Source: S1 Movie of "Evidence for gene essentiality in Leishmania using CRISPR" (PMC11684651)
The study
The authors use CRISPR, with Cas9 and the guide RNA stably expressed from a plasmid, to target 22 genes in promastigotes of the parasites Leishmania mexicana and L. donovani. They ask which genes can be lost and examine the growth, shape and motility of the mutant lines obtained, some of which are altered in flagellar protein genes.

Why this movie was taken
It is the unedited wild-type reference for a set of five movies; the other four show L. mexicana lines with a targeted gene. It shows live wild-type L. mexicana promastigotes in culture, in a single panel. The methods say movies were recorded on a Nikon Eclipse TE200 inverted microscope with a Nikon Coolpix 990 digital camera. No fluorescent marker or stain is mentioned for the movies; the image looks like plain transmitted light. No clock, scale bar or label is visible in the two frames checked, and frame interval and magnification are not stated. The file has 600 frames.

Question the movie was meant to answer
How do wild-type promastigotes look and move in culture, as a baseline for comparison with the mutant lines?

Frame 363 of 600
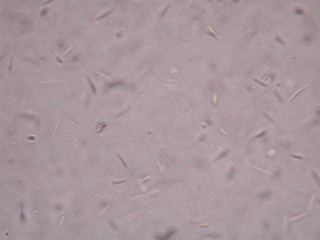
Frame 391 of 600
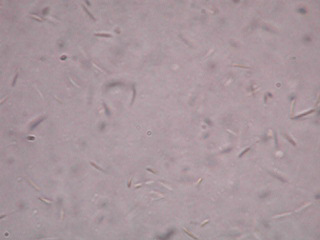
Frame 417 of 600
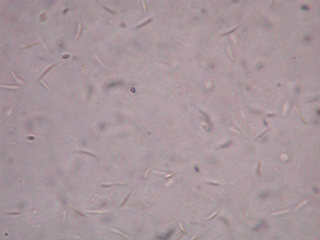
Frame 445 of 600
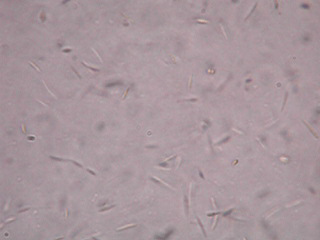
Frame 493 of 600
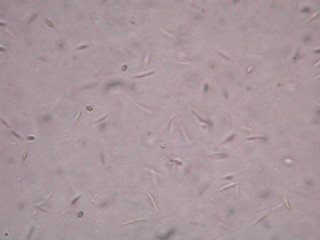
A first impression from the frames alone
Slow shared sideways drift of non-swimming bodies, suggesting weak, depth-dependent fluid movement beneath the swimming. Seen: from about frame 359 to 530 the upper-left body that had been a bright dot or dark ring, the bright rod and the pale spot all shift rightward by roughly one to one and a half body lengths (estimated by eye). A second slow body at upper left and one at the left edge also creep right late in the movie. The arched shadow and fixed rings stay put, but they are dirt in the optics, so they cannot exclude movement of the whole sample. The oblique spindle and the dark corner body move right much less, so simple stage drift does not explain everything. Inference: slow convection, shear or settling at different depths carries passive cells. The notes used opposite turns to argue against flow. That still holds for the swimmers, but a weak drift could add noticeably to the reported median shift of about half a body length per 30 frames and make non-swimmers look like slow swimmers.

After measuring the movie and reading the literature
Non-swimming parasites creep sideways, partly together
In the wild-type movie the five picked non-swimming Leishmania cells do creep right, and part of that is the whole sample being moved, but six other slow bodies do not drift clearly and the effect is too small to change how many cells count as swimmers.

Two tests came out weaker than the claim needs, and one cannot be run. Bodies not picked for drifting do not drift significantly; the on-axis alternative is only partly excluded; and nothing in this movie tells liquid from vessel.

Wild-type Leishmania promastigotes swim through the field in all directions, and between them sit a few bodies that do not. The five that the first reader named as creeping right do so, 5 of 5, by 18-30 px (four of them) between frames 420 and 595, while dirt stays put. Their rate is 13.8 +/- 2.0 px per 100 frames; six other slow bodies in the same frames go right in 5 of 6 but average only 3.4 +/- 1.8, which is not significant. An automatic search finds 11 of 14 slow bodies going right at frames 360-600 and 8 of 11 at frames 0-200, whereas seven bodies at frames 230-400 show none. So a shared rightward tendency exists, it comes and goes, and it explains only part of the named shifts.

The firmest shared movement is outside the reported window. At frames 248-264 all five measurable bodies jump right by 3-8 px and then come back, while the microscope's dirt holds still. No other part of the movie has such a common jump (0 windows). Velocities of different bodies are correlated in x, not in y. The camera also shakes by up to 2 px, but returns.

The rest is individual. Six of seven elongated bodies move more along their axis than across it (p=0.006), falling to p=0.06 under the larger drift correction. Slow swimming, sinking and chance remain open because flagella cannot be seen. Depth dependence is not supported, though the focus measure is crude.

The suggested consequence fails: subtracting drift changes the fraction of moving cells by at most 0.004, and the median 30-frame shift drops by less than 1 px of 10.

Only 1 of 4 other movies, the PKAC1 mutant, has a clear shared drift, left and down; none repeats the rightward one. An injected drift was recovered.

The source paper does not mention drift in its text, Figs 5 and 6 or the reviewer responses. It is routine: an L. mexicana motility screen subtracts bulk-flow drift (PMC6615630). What is left is a measurement, not a discovery.

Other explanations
1. Depth-dependent convection or shear, as proposed: about 15%. For: speeds differ, one body reversed. Against: speed unrelated to contrast, a crude stand-in for defocus (rho -0.04, p=0.92, n=11; at 230-400 rho -0.57, p=0.18, n=7). True depth cannot be measured here, so not excluded.
2. Individual slow motion along the body axis is the larger part: about 20%. For: 6 of 7 elongated bodies move more along than across, share 0.65 against 0.50 for random axes (p=0.006); after subtracting the unselected drift 6 of 7, p=0.009. Against: after subtracting the 11-body drift p=0.06 (7 of 7); rod is nearly even (20.9/16.6 px) and spindle moves across (9.9/14.2). Passive sinking of a tilted rod would also favour the axis. Beating cannot be seen.
3. Camera jitter: real, excluded as the cause. Dirt on one optical plane jumps -1 to -2.3 px and returns, in S1 and S4; removed from the slopes.
4. Stirring by swimmers: could give the scatter, not the shared jump. Untested.
5. Selection: shown to inflate the first reader's drift (13.8 named against 3.4 others).

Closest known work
PMC6615630 (opened), nearest: L. mexicana promastigote motility. States that drift 'due to bulk fluid flow' is visible as mean population movement between frames, models it as translation and scaling and subtracts it, with fixed cells as reference for sedimentation and Brownian motion. Same: shared drift under swimming. Differs: 250 um chamber; slow cells not followed one by one. Left as new: only the measurement in this movie and the unproved on-axis bias.
PMC8238501 (opened): L. mexicana in 3D; chambers sealed, and in the chemotaxis assay 30 min are allowed for transient convection to dissipate. Same concern; no drift in open culture.
PMC4992151 (not opened, abstract only): swimming algae displace particles at close encounters; possible source of scatter.

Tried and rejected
Withdrawn: that the second upper-left body alone speeds up near frame 440. It goes from 9.3 to 24.1 px per 100 frames, but the other upper-left body (-4.9 to 17.4), the pale body (1.6 to 12.4) and the spindle (5.6 to 10.9) speed up too. Withdrawn: that all-cell drift equals the slow-body rate. Drift making non-swimmers look like swimmers: subtracting the slow-cell drift changes the fraction above 3, 5 or 8 px per 30 frames by at most 0.004; removing 0.05-0.15 px/frame takes the median from 10.4 to 9.5-10.3 px. Shared y drift: pair correlations null. S4 debris as a vessel mark: shows the same jumps as dirt. Exact repeated frames: none. Early 'fixed ring' track followed passing cells, discarded.

